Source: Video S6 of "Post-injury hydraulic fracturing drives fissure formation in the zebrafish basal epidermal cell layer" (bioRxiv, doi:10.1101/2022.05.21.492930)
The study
The authors use a glass needle to impale and tear the tailfin of living, anaesthetised zebrafish larvae 3 days after fertilisation, making two full-thickness cuts just posterior to the notochord. They film the larval epidermis, which has a superficial and a basal cell layer, and test how the surrounding medium and tissue contractility affect its response to the wound.

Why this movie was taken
It tests the role of myosin II. Basal epidermal cells express cytoplasmic mCherry as a volume marker (TgBAC(ΔNp63:Gal4); Tg(UAS:mCherry)), shown in grey. Left, labelled "vehicle": control larva (the caption says standard hypotonic E3 medium; the paper's vehicle control is 0.1% DMSO). Right: larva in E3 with 50 µM para-nitro-blebbistatin, a myosin II inhibitor, begun 15 min before imaging. Each frame is a maximum-intensity projection of a spinning-disk confocal stack, every 30 s; the printed clock (mpw, minutes post wound) runs from 0.0 to 44.5. Scale bar 50 µm.

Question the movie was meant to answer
Does inhibiting myosin II change what the basal epidermal cells do after a laceration, and if so, where and when?

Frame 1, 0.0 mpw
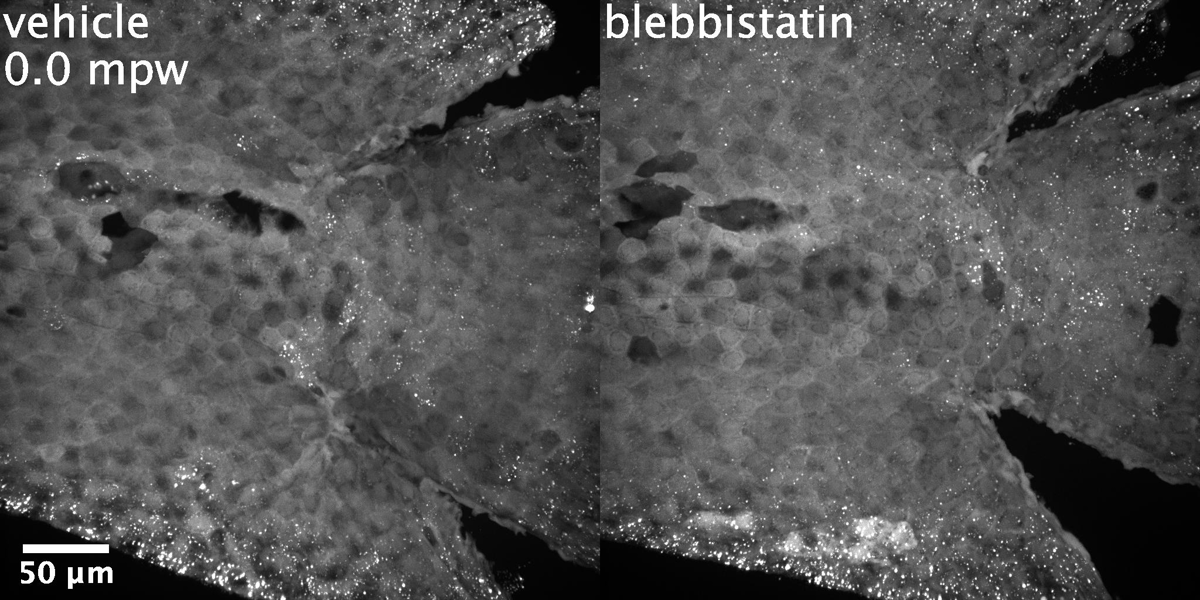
The zebrafish tailfin is wrapped in a two-layered epidermis, and the cytoplasmic mCherry fills only its basal cells, which sit on the basement membrane beneath an unlabelled superficial sheet. In other work on larval skin, these basal cells crawl to wounds with actin-rich lamellipodia, while superficial cells close gaps largely by actomyosin contraction (PMC7721437). Fresh water entering through a breach also dilutes the interstitial fluid and acts as an injury signal. Myosin II could tension the sheet, retract cell rears or pull on neighbours. Para-nitro-blebbistatin blocks its motor activity in both layers, so the comparison asks which part of the basal response needs contractility.

At the start, both larvae carry two cuts converging just behind the notochord. Away from them, basal cells form a continuous mosaic of compact polygons; only at the inner end of the control's lower cut is a short fan of cells already drawn toward the wound. Along the cuts the tissue is brighter and creased, probably because tearing folded or piled up cells. Sharp-edged dark polygons within otherwise intact epithelium are probably basal cells not expressing the mosaic transgene, rather than holes; the oval ones on the midline could instead be lateral-line neuromasts. The lower cut gapes wider in the treated larva, but this could reflect how each fin tore, so it is not yet evidence of a drug effect.

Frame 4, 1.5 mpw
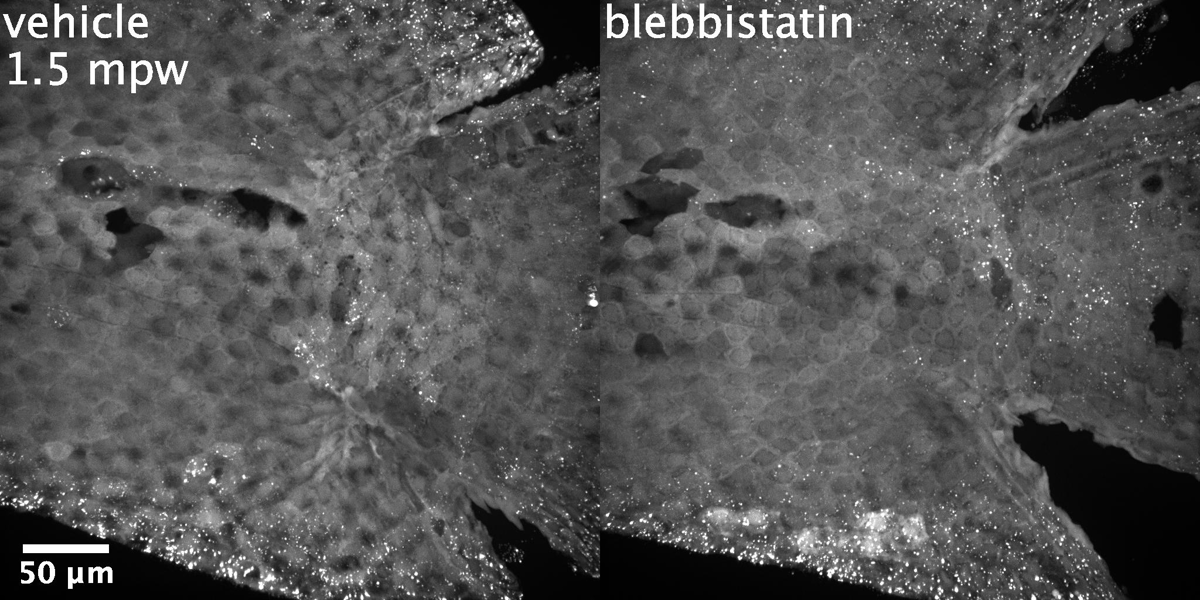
In the control, basal cells respond within 90 s. The sheet flanking the cuts slides toward the wound, about 5–7 µm relative to tissue near the anterior edge of the field. Cells beside both cuts stretch with it: the fan at the lower cut's inner end lengthens, and one cell below the upper cut is drawn into a spindle. The upper cut loses about two-thirds of its open area, its inner end closing outward by roughly 15–20 µm. Between the cuts, the smooth sheet becomes uneven, with sharper cell bodies and the first small dark clefts, where borders are being pulled apart or fluid is entering between cells.

The treated sheet also begins to slide, about 3–4 µm on each flank; tissue beside the lower cut becomes streaked toward it and its inner end advances outward, but both cuts stay wide and the tissue between them remains much smoother. Initial movement therefore probably does not require full myosin II activity, whereas contractility may help deform cells and draw the edges together. Lamellipodia are not resolved, so basal crawling, which other lacerated larvae begin within about two minutes (PMC7721437), cannot be separated here from pulling by the unlabelled superficial layer or recoil of the fin, and the cuts differed from the start.

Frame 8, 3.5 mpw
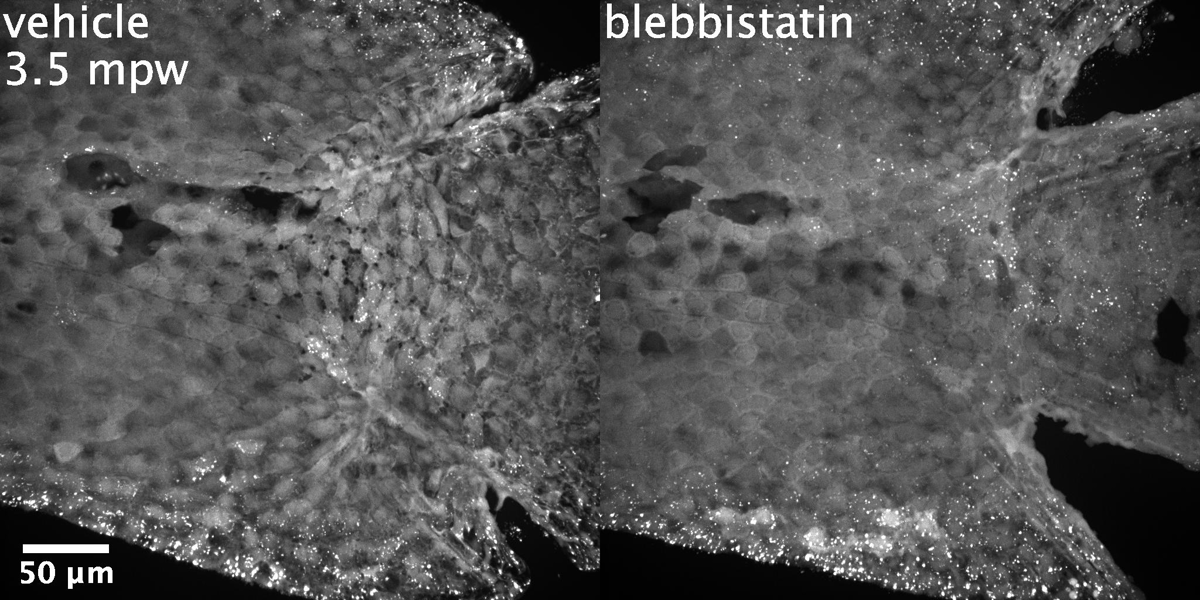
In the control, basal cells between and posterior to the cuts are parting at their borders. From 2.0 min they resolve into compact, bright bodies, and dark gaps widen at their borders and corners. The change begins near the line joining the cuts' inner ends and spreads posteriorly by 3.5 min. The gaps are probably filled by fluid from outside: in a companion movie, dextran in the medium floods such gaps, and in another, isotonic medium largely prevents them although cells still move. The brightening fits cytoplasm gathering into thicker cells more than water loss, since basal cells elsewhere swelled by about half within 90 s of wounding in fresh water (PMC7721437); contraction could add to the rounding. Farther anterior, cells stay smooth and closely packed, yet they too are sliding toward the wounds, so motion runs ahead of border opening.

The blebbistatin-treated sheet shows almost no rounding or gaps, suggesting that myosin II promotes them, though a delay cannot yet be told from a block. Its flanking tissue slides about as far as the control's, roughly 10 µm relative to anterior tissue since the start. The lower cut's inner end advances about 10 µm, a bridge encloses a small opening in the upper cut, and a dark cell between the cuts narrows. Sliding toward the wound is therefore separable from border opening, though its driving layer remains unclear.

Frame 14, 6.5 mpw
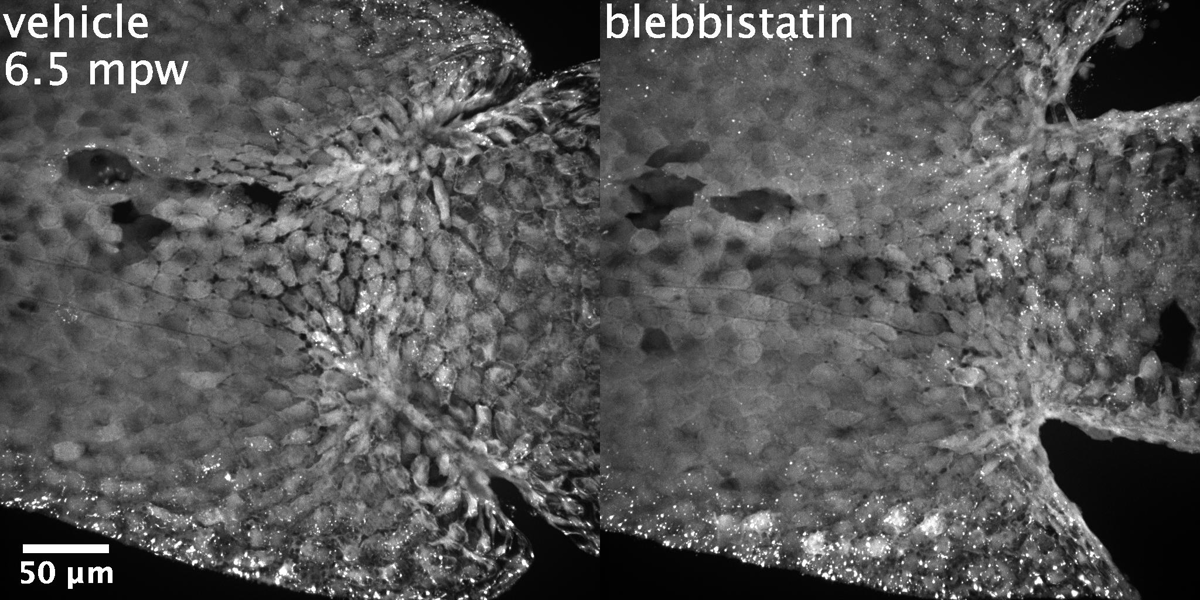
The blebbistatin-treated basal cells now also round up and separate, about 2.5–3 min after the control. From 4.5–5.0 min the sheet behind the cuts resolves into discrete bodies, and dark gaps open around them and around cells just anterior to the line joining the cuts' inner ends. Full myosin II activity may therefore speed or strengthen the opening but is not strictly required. Incomplete inhibition could explain the delay, as could fluid entry between cells that proceeds without contraction; different wound geometry may also contribute. In both larvae the slide toward the wounds ends by about 5–6.5 min. It has carried flanking cells about 10–15 µm in the control and 17–19 µm under the drug, so contractility is not limiting for this movement.

In the control, border opening travels anteriorly by a few tens of micrometres. Newly parted cells point toward the wounds, with gaps along their flanks, and those beside the upper seam align like spokes. These cells had already slid before their borders opened, so opening follows migration rather than launching it; a spreading signal, fluid pressure or mechanical relay could carry it. The control's upper cut has shrunk to a narrow slit while its lower cut stays open at the mouth, and both treated cuts still gape.

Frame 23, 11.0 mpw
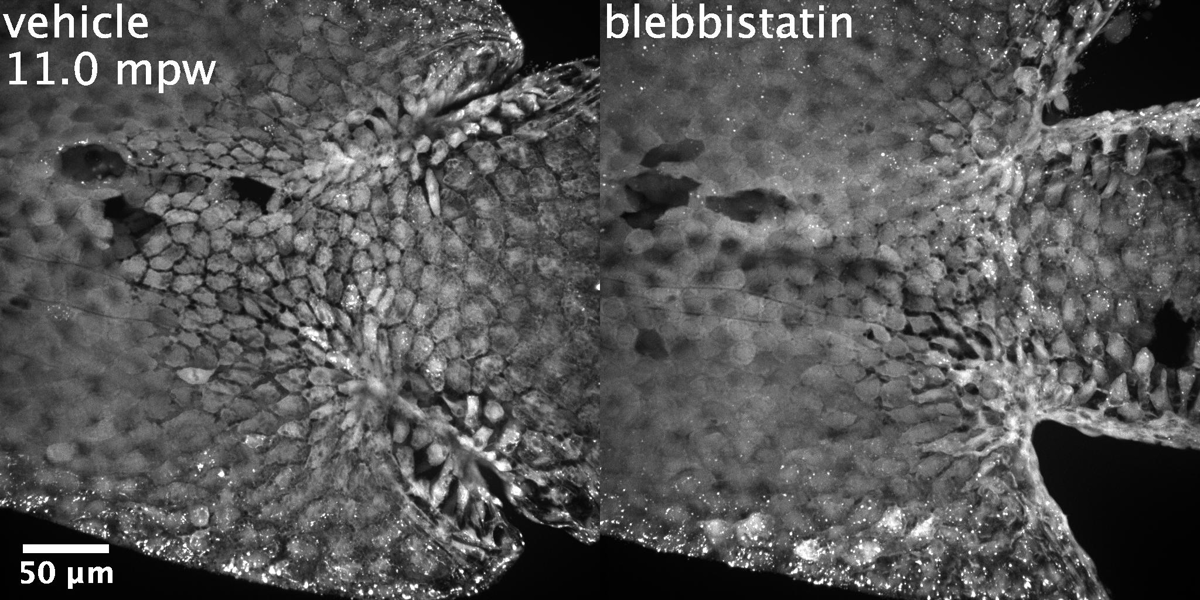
In the control, border opening sweeps anteriorly through basal cells that had slid toward the wounds earlier but kept their borders closed. Dark clefts outline successive cells until the front lies about 70 µm farther from the wounds along the midline, roughly 15 µm/min. Many newly outlined cells are still polygonal, so parting does not need strong elongation. Nearer the cuts, some earlier gaps narrow as cells repack. The sheet no longer advances, and instead the whole tail shifts slightly back, so a relay of moving cells tugging on the next is less likely than spreading fluid, pressure or contraction. At this front, one cell has rounded and brightened around a dark bar, probably a metaphase plate.

The blebbistatin-treated cells respond strongly but more locally. Around the lower cut they lengthen into a radial fan, with gaps widening and thin strands linking neighbours, and cells along the posterior flap stand out toward its edge. Myosin II therefore seems dispensable for polarising toward the wound, probably through actin-driven protrusion, but may help pass border opening to distant cells. Poor rear retraction could stretch these cells. Both treated cuts still gape, their inner ends nearly stationary, so cell elongation is not closing them.

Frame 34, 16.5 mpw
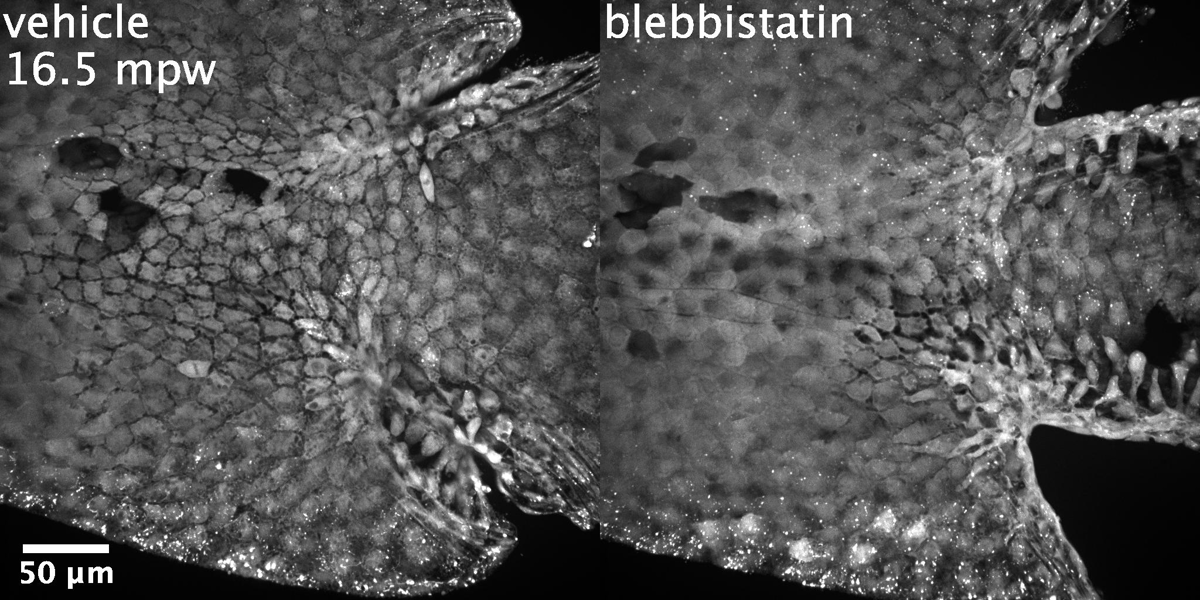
In the control, the response is now mostly a travelling change in cell borders, not bulk migration. Dark clefts outline basal cells roughly 50 µm farther anteriorly, at about 9 µm/min, slower than before. The unlabelled patches they pass barely move, so these cells gain little ground. Behind the front, the sheet between the cuts smooths and gaps narrow, suggesting that cells relax and re-seal as the signal, fluid or strain fades. Small round dark spots appear inside cells near the lower cut; these are probably fluid-filled vacuoles, like the large PI3P-bearing vesicles that basal cells gather after wounding in a companion movie, and could come from taking up fluid. The lower cut's lips draw closer.

In the blebbistatin-treated larva, clefts advance less than 10 µm anteriorly, about half of it a backward shift of the whole tail, strengthening the case that contractility helps spread border opening, though cut geometry remains a confound. Cells along the posterior flap's lower edge become stalked, with bulky bodies and thin necks. Inefficient rear retraction could do this, but club-shaped cells also stand in the gaps beside the control's cuts, so the form itself is not specific to inhibition; tethering to neighbours is as likely. Both cuts stay open.

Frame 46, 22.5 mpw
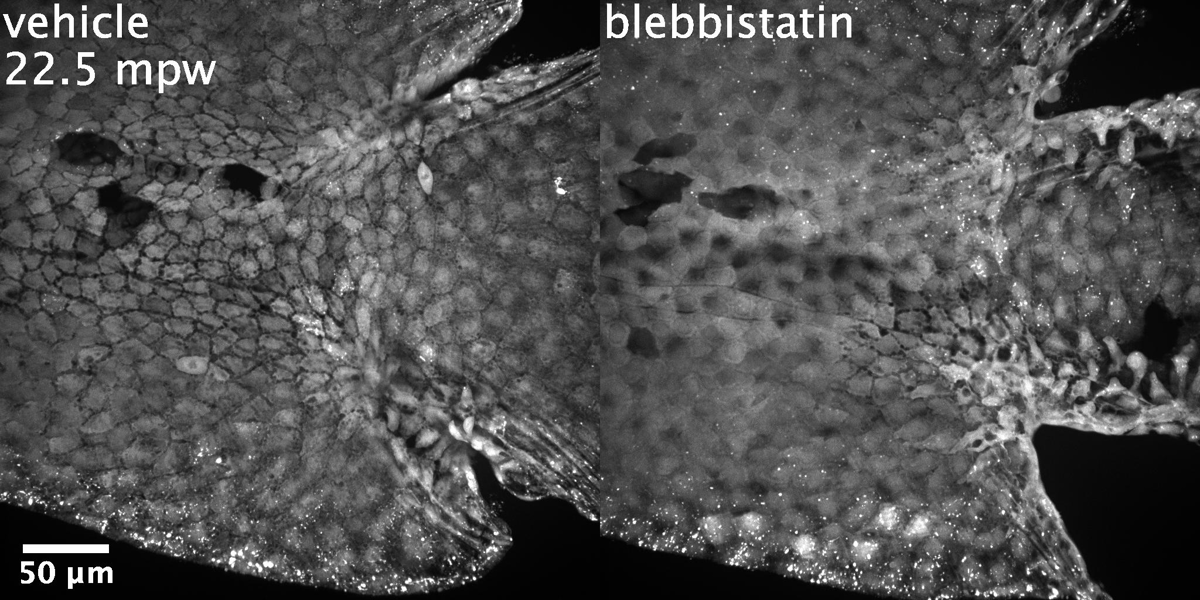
The control's border response has now reached the anterior edge of the field, with dark clefts outlining basal cells that were still smooth at 16.5 min, so its final range and speed can no longer be measured. The unlabelled patches remain almost fixed, so cells are still changing their borders without advancing much. Behind the front, clefts thin and the tissue between the cuts stays smooth, consistent with the response being transient at each place: cells probably respread and re-seal as strain or fluid drains away. The lower cut's mouth stops narrowing and begins to widen. In the posterior flap, a bright, irregular body crawls about 30 µm inward past stationary basal cells, at 5–6 µm/min, changing shape; it is probably a phagocyte carrying mCherry debris.

In the blebbistatin-treated larva, the anterior front has essentially stalled, while gaps near the lower cut's inner end narrow and cells there become crowded and speckled with small dark spots, perhaps vacuoles. Local recovery therefore probably needs little myosin II, whereas long-range spread may depend on it. The stalked cells beside the posterior flap persist with little net movement, suggesting that they are tethered or slow to retract, and both cuts remain open.

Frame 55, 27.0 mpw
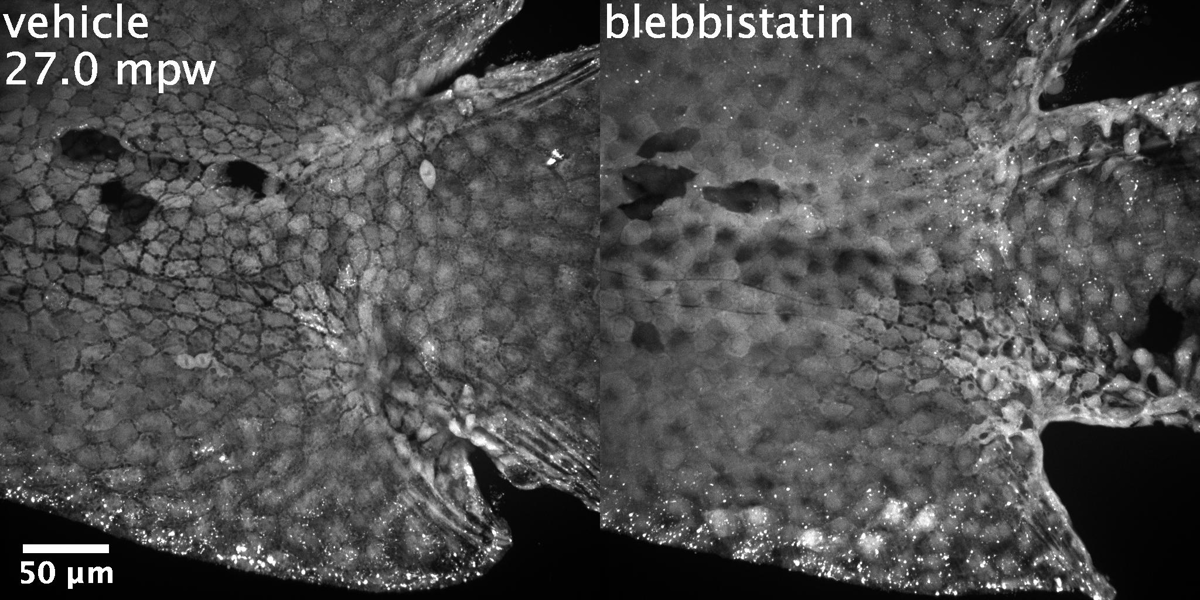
Both epidermises are now mostly settling rather than recruiting new cells. In the control, the clefts persist around anterior basal cells but become finer in places, while the sheet between the cuts stays smooth. Beside the lower cut, the separate, elongated bodies merge into a more even sheet as the gaps between them narrow, probably by respreading and re-sealing. The cut's mouth nevertheless widens by several micrometres as its ventral lobe draws back, so border recovery is not closing the wound.

One bright, rounded control cell anterior to the lower cut completes division: its dark central bar, present since 11.0 min and probably the metaphase plate, has split in two by 24.5 min, and a furrow separates two daughters by 27.0 min. The cell rounded only after wounding, between 6.5 and 11.0 min, but one division cannot show that the wound triggered it; it does show that mitosis proceeds while the surrounding borders are parted.

In the blebbistatin-treated larva, the anterior border front remains stalled and cells near the lower cut partly close their gaps. Lobed cells along the upper cut's posterior edge flatten, but the stalked cells beside the lower cut persist. Recovery thus proceeds locally despite inhibition, while both cuts remain open.

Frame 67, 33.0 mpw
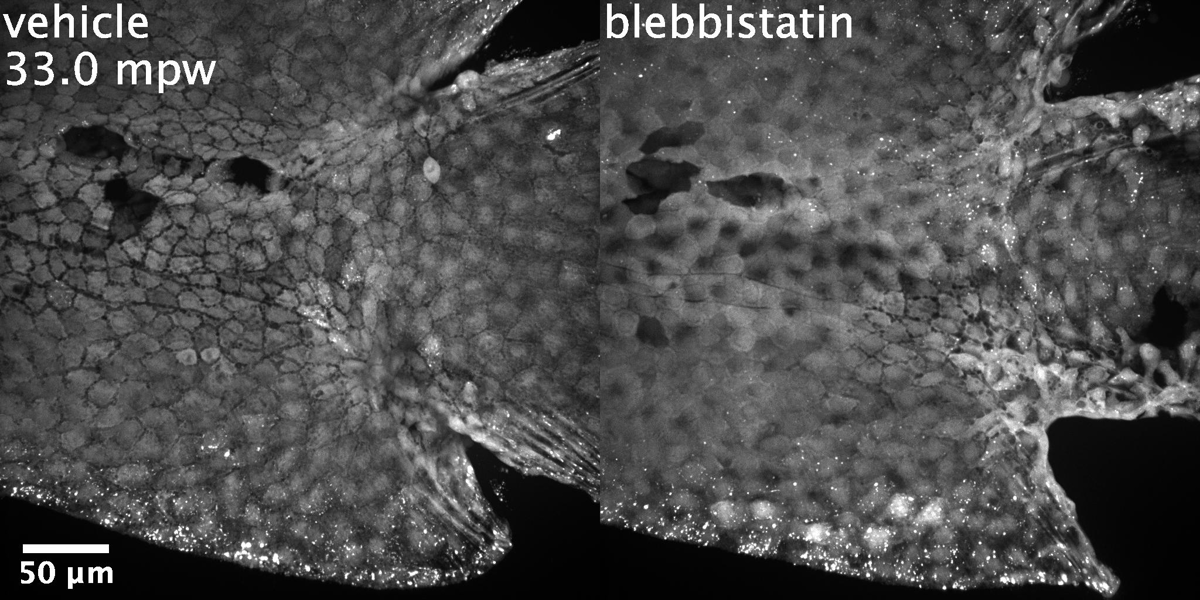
Both epidermises continue to re-seal slowly, with no new wave of recruitment. In the control, clefts among anterior basal cells become thinner and more broken, although the mosaic is still outlined there. Beside the lower cut the remaining bright, elongated cells blend further into their neighbours. Recovery therefore lags well behind the initial opening, probably because cells must respread and rebuild close contact as strain or swelling subsides. The anterior cells hold their places, so this is shape recovery rather than renewed migration. The lower cut meanwhile gapes again, its mouth widening from about 28 to 40 µm as the ventral lobe pulls back, while the upper cut stays a narrow slit.

The two-lobed control cell is now two separate round daughters, each with a dark centre that may be a condensed or re-forming nucleus. The spindle-shaped cell below the upper cut has shortened into a plump oval, about 16 µm long against 24 µm at 16.5 min, with an irregular dark centre; it may be a second cell in mitosis, or simply rounding as its pull is released.

In the blebbistatin-treated larva, cells along the upper cut's posterior lip flatten further. Stalked cells beside the lower cut persist, with wide gaps between them, and the anterior front stays stalled. Limited spreading thus continues under inhibition without closing either gap.

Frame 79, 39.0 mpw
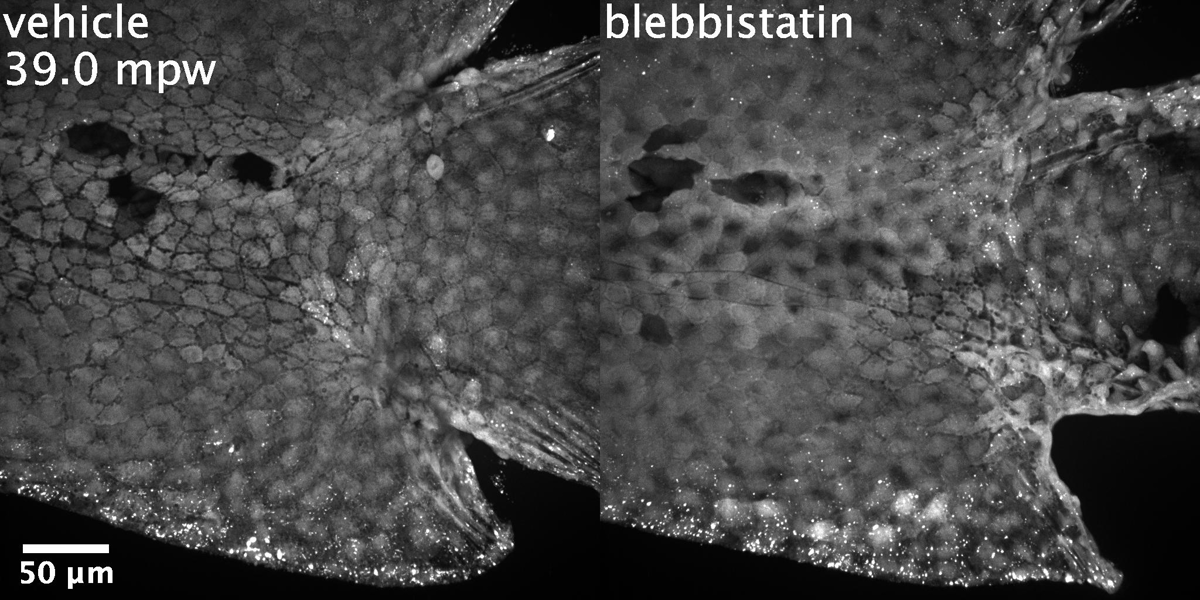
Both epidermises keep re-sealing, and neither shows a clear new front of cleft opening. In the control, clefts among anterior basal cells below the midline thin and fade, while those nearer the midline still outline cells, so recovery is patchy. The two daughter cells lose their bright, rounded outline and blend into the mosaic, consistent with respreading after division. This supports the division reading and shows that cells here can rebuild a flat shape within minutes. The lower cut remains widely open at its mouth.

In the blebbistatin-treated larva, gaps anterior to the lower cut are reduced to rows of dark dots along the cell borders. Neighbours have probably rejoined in places, trapping pockets of fluid between contacts. The stalked cells still bend and reshape their necks but make little headway, so they are not inert; inefficient rear retraction or tethering remains plausible. An unlabelled patch anterior to the cuts keeps its length of about 46 µm, and the slight posterior shift of the cuts' inner ends is shared by the whole tail, so the sheet is not being stretched further toward the wounds. Both cuts stay open.

